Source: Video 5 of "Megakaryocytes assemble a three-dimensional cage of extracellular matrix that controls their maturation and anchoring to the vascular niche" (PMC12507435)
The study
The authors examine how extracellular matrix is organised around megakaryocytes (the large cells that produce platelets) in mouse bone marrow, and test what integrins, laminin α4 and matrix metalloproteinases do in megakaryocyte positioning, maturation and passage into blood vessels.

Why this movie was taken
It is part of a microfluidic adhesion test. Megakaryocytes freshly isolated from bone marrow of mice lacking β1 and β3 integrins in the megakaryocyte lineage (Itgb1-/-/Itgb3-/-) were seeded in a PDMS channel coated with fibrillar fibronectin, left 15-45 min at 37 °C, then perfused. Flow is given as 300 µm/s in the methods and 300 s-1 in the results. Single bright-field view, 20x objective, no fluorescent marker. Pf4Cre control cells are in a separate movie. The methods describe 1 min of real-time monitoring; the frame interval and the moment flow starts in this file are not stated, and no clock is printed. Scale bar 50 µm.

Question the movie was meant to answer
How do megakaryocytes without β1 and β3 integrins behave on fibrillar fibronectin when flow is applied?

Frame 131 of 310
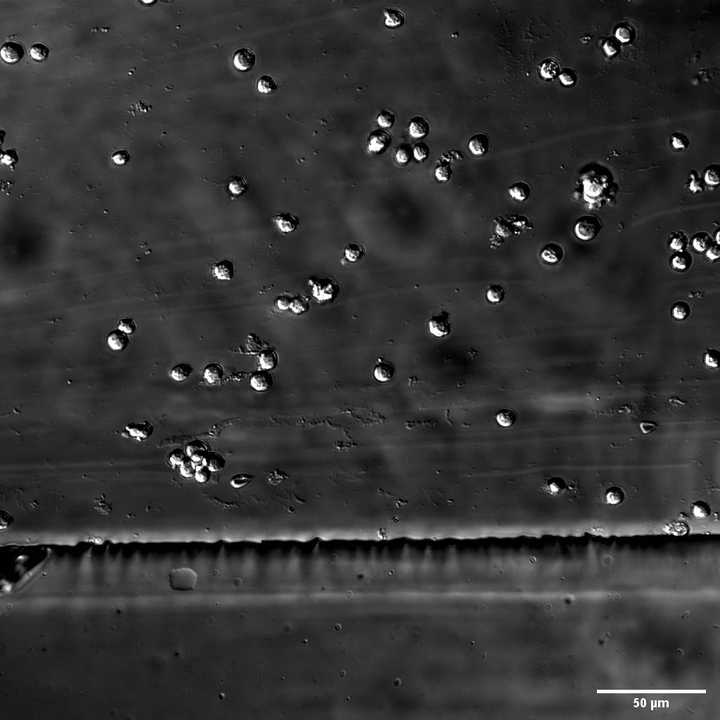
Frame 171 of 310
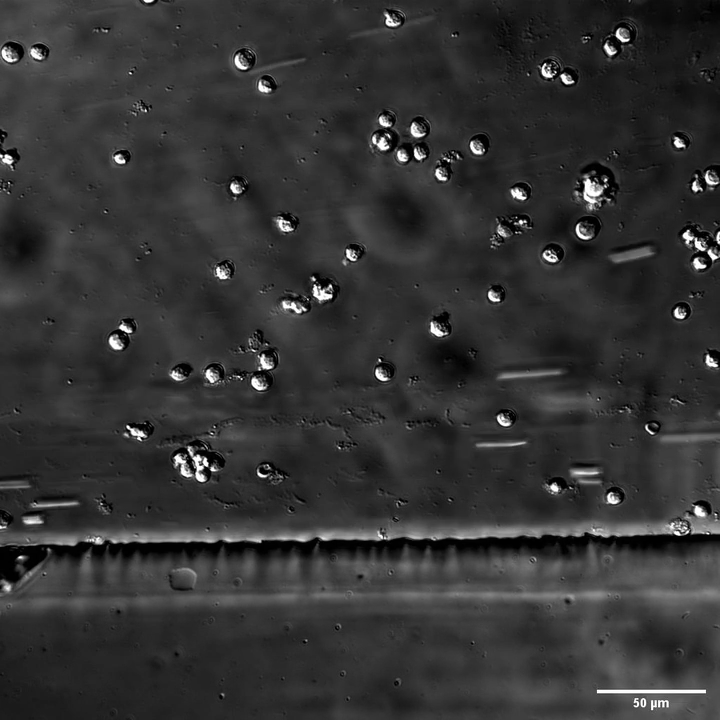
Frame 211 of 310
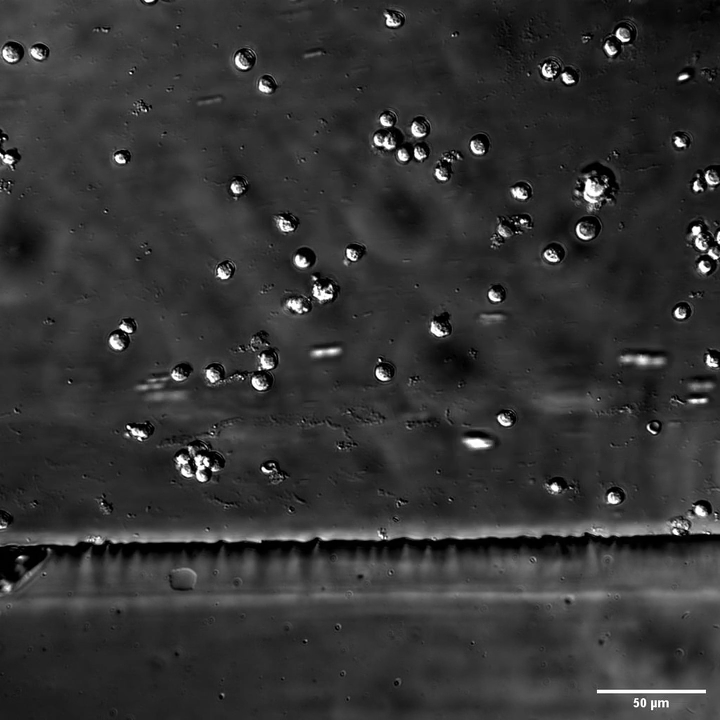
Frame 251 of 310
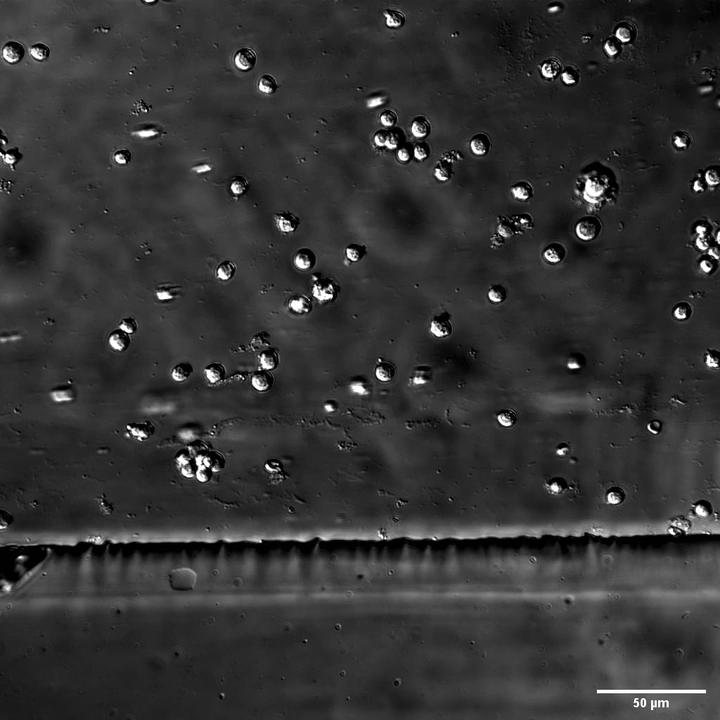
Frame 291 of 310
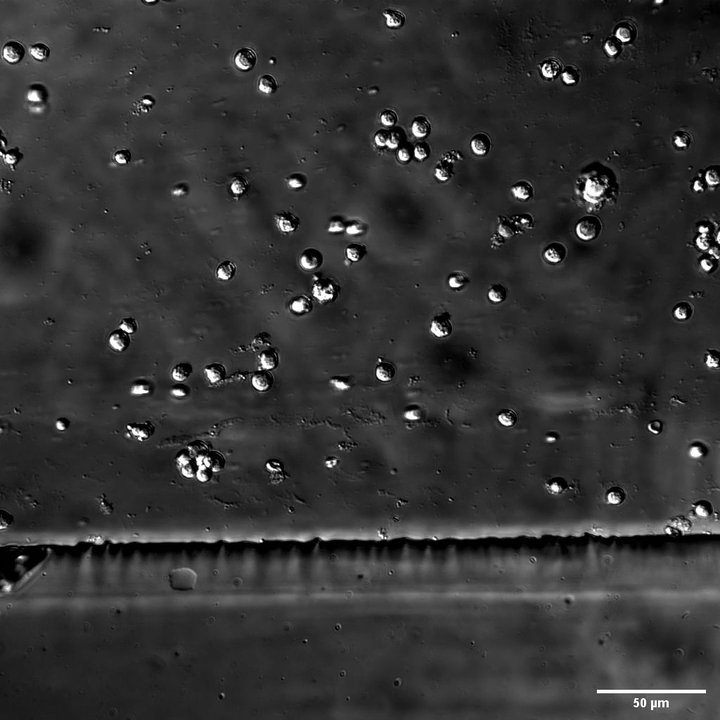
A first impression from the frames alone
Attached cells recoil upstream when flow falls, so much of the displacement under load was stored elastic strain. Frames show: passing-cell streaks shorten from frame 146 on. Residents ease back upstream by up to about 0.7 µm by frame 171, and looser bodies by several µm, while the channel wall stays fixed and drifting cells still go downstream. Established knowledge: membrane tethers, cell cortex and fibronectin fibres can all store elastic strain. Inference: these cells hang on a spring that need not involve β1 or β3 integrins. Granular patches recoil too, so the spring may partly be the fibrillar coating or sticky extracellular strands, such as DNA from damaged cells. An adhesion test that only counts lost cells would miss this.

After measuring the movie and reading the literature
Stuck cells spring back when flow slackens
In one movie, 31 of 31 tracked cells or small clumps stuck to a channel floor, pushed about one micrometre downstream by fast flow, crept back by roughly two thirds of that as the flow slowed.

Untested first: no marker shows which bodies lack integrins, nothing shows which structure stretches, and no second movie contains an unloading step. The result is one channel.

Within it, the motion is real. The file has 31 distinct images. While flow was fast, attached bodies crept downstream, a median 1.22 µm in the 27 that could be followed from the start. Passing streaks then shortened from 108 px at frame 141 to 16 px at frame 301. From frame 131 the bodies reversed: 29 of 31 were more than 0.05 µm upstream by frame 171 and 31 of 31 by frame 301, median 0.80 µm. Of twelve bodies left out for poor tracking, ten moved the same way and two were lost. The wall stayed within 0.03 µm along the flow axis; nearby floor accounts for little, leaving 0.64 µm to the cells. Bodies that crept most recoiled most (rho 0.79), returning about 65%.

From frame 231 drifting bodies were matched downstream 35 times and upstream 6 times, while 30 of 31 attached bodies still eased upstream. A reversed flow therefore fails there. Between frames 141 and 201, when most of the recoil occurs, there were too few matches to prove direction; the smooth slowing makes reversal unlikely. A small focus effect probably exists, since floor marks shift slightly and the recoil angle at the top of the field differs from the streaks by about 8 degrees.

The best reading is viscoelastic creep and partial recovery of the cell and its contact, perhaps with membrane tethers. Granular patches recoil too, but by 0.18 µm, so the coating is a likely lesser contributor. Recoil did not depend on body size. Delayed recovery and following of a still-falling load cannot be separated.

The reader's further step, a spring independent of beta1 and beta3 integrins, is not supported. The deletion is in the megakaryocyte lineage; most single residents are about 8-11 µm across, and the one labelled megakaryocyte left before the recoil. The DNA idea is untested.

The control movie shows creep on loading, and no recoil during a low-flow stretch that followed no sustained load; it neither confirms nor refutes.

The paper scores adhesion percentages and shows before, during and after stills. E. coli creeping forward and relaxing partly backward is already published (PMC4256016), as is T. cruzi returning after flow (PMC10032539). What remains new is a measured case in marrow cells, of modest interest.

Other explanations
1. Stage drift: excluded; wall within 0.03 µm in x.
2. Focus change or channel relaxation: probably a small part (floor marks shift up to about 0.1 µm, and the top-band angle is off by 8 degrees), but it does not give the 0.64 µm excess or body-specific rho 0.79. Under 5% as main cause.
3. Flow reversal: against it from f231 (35 downstream to 6 upstream matches, while 30 of 31 bodies move upstream). Not excluded by direct measurement for f141-f201, where about two thirds of the recoil occurs; a smooth fall in streak length makes it unlikely (about 5%).
4. Active upstream crawling: about 3%; all bodies at once, at unloading, rounded, in proportion to prior creep.
5. Fibrillar fibronectin or extracellular strands such as DNA as main spring: about 20%; patches recoil, but less. No DNA or fibronectin label.
6. Elastic following of a still-falling load versus delayed recovery: cannot be separated, since drift also keeps slowing.

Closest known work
Nearest, PMC4256016 (opened): E. coli in flow crept forward as shear rose and relaxed backward when it fell, not to the original position. Same creep and incomplete recoil; there the organism is a bacterium and the spring is uncoiling fimbriae.
PMC10032539 (opened): T. cruzi on membrane nanotubes is dragged by flow and returns near its place when flow stops. Differs in visible long tethers and larger distances.
PMC8230032 (opened): review of viscoelastic neutrophil tethers; mechanism only.
PMC4928115 (not opened, abstract only): load-bearing tethers of rolling neutrophils.
Left as new: measured values for 31 unspread bodies in a mouse marrow preparation on fibrillar fibronectin. No such report for megakaryocyte preparations found in 7 searches.

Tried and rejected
Recoil versus diameter: none (rho -0.14, n=23). Control Video 4: at low flow f46-f99 the stronger-contrast residents (n=47) stay within a median of about 0.03 µm (no recoil), but no sustained high load came before; on reloading they move about 0.25 µm downstream by f121 and stay. Direction of flow in f141-f201: too few matches (2 to 0). First statement that direction was clear from f211 withdrawn after; it is clear from f231. Streak lengths before f141 not used. Overlapping boxes removed: 33 to 31, same result. One script returned nothing and was rewritten.

